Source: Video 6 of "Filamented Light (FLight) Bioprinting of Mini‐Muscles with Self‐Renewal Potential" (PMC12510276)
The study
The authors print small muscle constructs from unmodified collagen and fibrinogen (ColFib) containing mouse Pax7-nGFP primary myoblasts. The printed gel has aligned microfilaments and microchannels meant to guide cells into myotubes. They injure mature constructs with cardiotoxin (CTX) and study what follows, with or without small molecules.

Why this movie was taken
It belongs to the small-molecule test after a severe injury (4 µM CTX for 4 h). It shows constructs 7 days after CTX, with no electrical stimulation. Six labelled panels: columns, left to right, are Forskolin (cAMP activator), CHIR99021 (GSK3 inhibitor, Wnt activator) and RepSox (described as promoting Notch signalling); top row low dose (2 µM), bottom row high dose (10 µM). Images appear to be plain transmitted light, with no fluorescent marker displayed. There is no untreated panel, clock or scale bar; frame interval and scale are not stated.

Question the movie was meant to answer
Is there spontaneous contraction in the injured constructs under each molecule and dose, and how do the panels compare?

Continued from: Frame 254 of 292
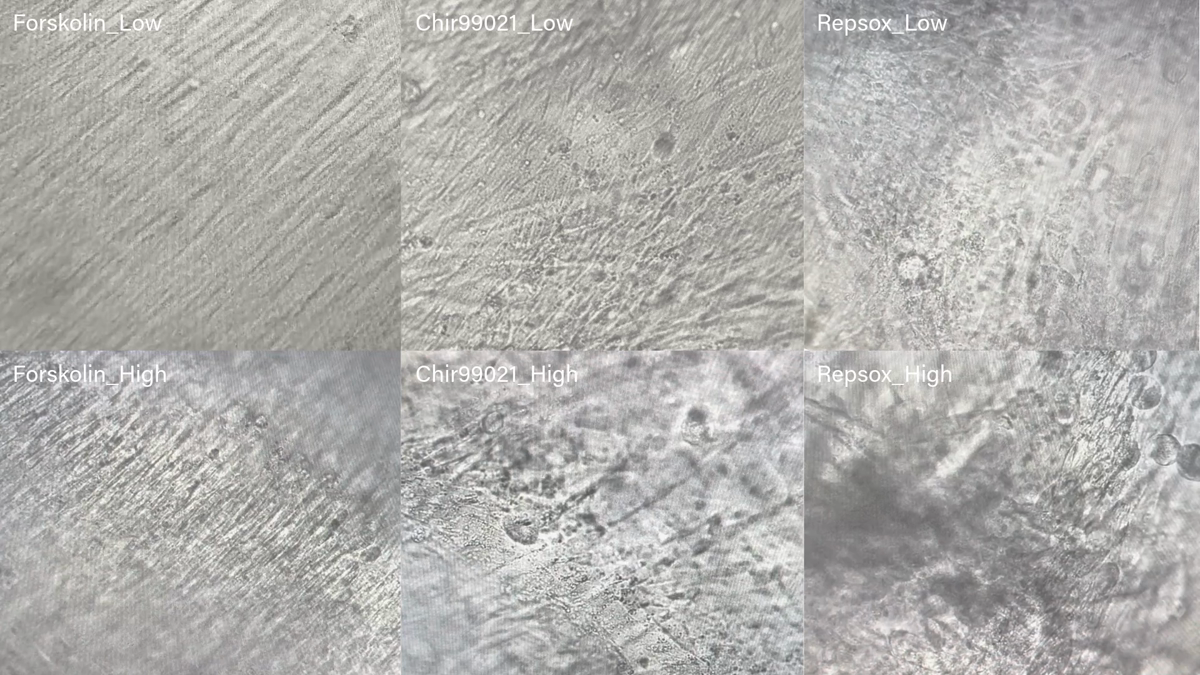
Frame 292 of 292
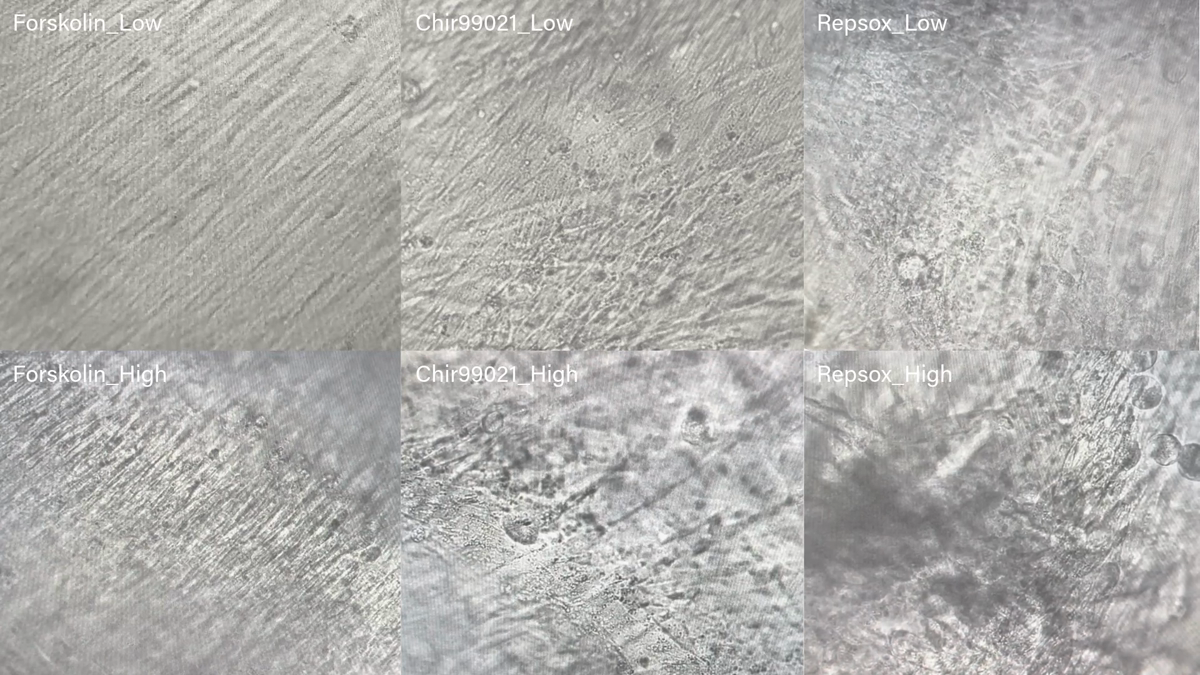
Both RepSox constructs are still beating as the movie ends. In high RepSox the margin twitches at about frames 255, 267, 278 and 288 and is at rest in frame 292; the fanned tissue twitches three times, sharing only the last beat. The margin's excursions are as large as at the start, so excitation, calcium release and recovery have held up throughout. The paired spheres move with the margin, while the upper sphere and the rod barely follow, which argues for cells tugging attached neighbours rather than spheres drifting in fluid. Low RepSox twitches four times, and frame 292 catches another shortening. Its movement is about a third as large as in the high-dose margin.

The forskolin striations and the cells under low CHIR99021 show no comparable movement, so aligned structure did not bring visible beating. High CHIR99021 is settled apart from a small late shift. RepSox at both doses is therefore where spontaneous contraction is seen. Without an untreated construct, replicate fields or calcium recording, this cannot establish a drug effect or show that the other fibres are inexcitable.

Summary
Myotubes fire, release calcium from the sarcoplasmic reticulum and shorten; relaxation and elastic gel recoil then restore length. Seven days after cardiotoxin, the RepSox constructs do this repeatedly at both doses. In high RepSox the margin beside the spheres twitches 28 times from frame 10 to frame 288, 9 to 12 frames apart, after relaxing from an earlier beat at frame 1. Each twitch lasts about two frames at half height, rises faster than it falls, and does not fade. Tissue fanning into the far side of the opaque mass twitches 25 times at its own slower rate, about every 11.5 frames, and another edge of the mass moves about every six. In low RepSox one patch twitches about every eight frames, 35 times from frame 4 to frame 284, with excursions about a third as large. All return to the same resting position.

Both forskolin constructs and low CHIR99021 keep still. A granular band in high CHIR99021 trembles rapidly in bouts, as one piece, which is more likely shaking than beating.

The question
The movie answers it partly. RepSox contracts spontaneously and rhythmically at both doses, more strongly and at more sites at 10 µM. I found no twitch in forskolin at either dose or in low CHIR99021, in a search of every frame able to detect movements about as small as those in low RepSox; low forskolin is the noisiest and least certain. High CHIR99021 is unresolved. One field per condition, no untreated construct and different focal planes cannot establish a drug or dose effect. A companion movie of ColFib constructs, labelled only by time after cardiotoxin with no molecule named, also beats at two and seven days, so recovery of beating need not require RepSox; whether its injury was equally severe is not stated. Without a clock or scale, beat rate and shortening cannot be given in physical units.

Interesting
1. High RepSox holds at least two groups that beat at different rates and drift in and out of step. This suggests several separate pacemaker-like myotubes or calcium-release oscillators. I am confident of the separate rhythms, not their source. Calcium imaging with tetrodotoxin, ryanodine and blebbistatin would separate membrane firing, store release and crossbridge force.

2. Force stays local. The fan and the tissue at the rod's tip draw together by roughly 1% of the distance between them while the rod hardly moves, and a margin beat moves the paired spheres but not the fan. A few active fibres probably pull on passive gel. I am confident that motion is uneven, less so about which fibres generate it. Whole-field displacement mapping with calcium imaging would show that.

3. Forskolin tissue is the most aligned yet does not beat, while granular low-RepSox tissue does, so alignment and spontaneous activity can separate. Confidence is moderate, because striations may include gel filaments and isometric force would be invisible. Sarcomeric actinin and myosin staining with electrical pacing would distinguish silent fibres from immature or absent ones.

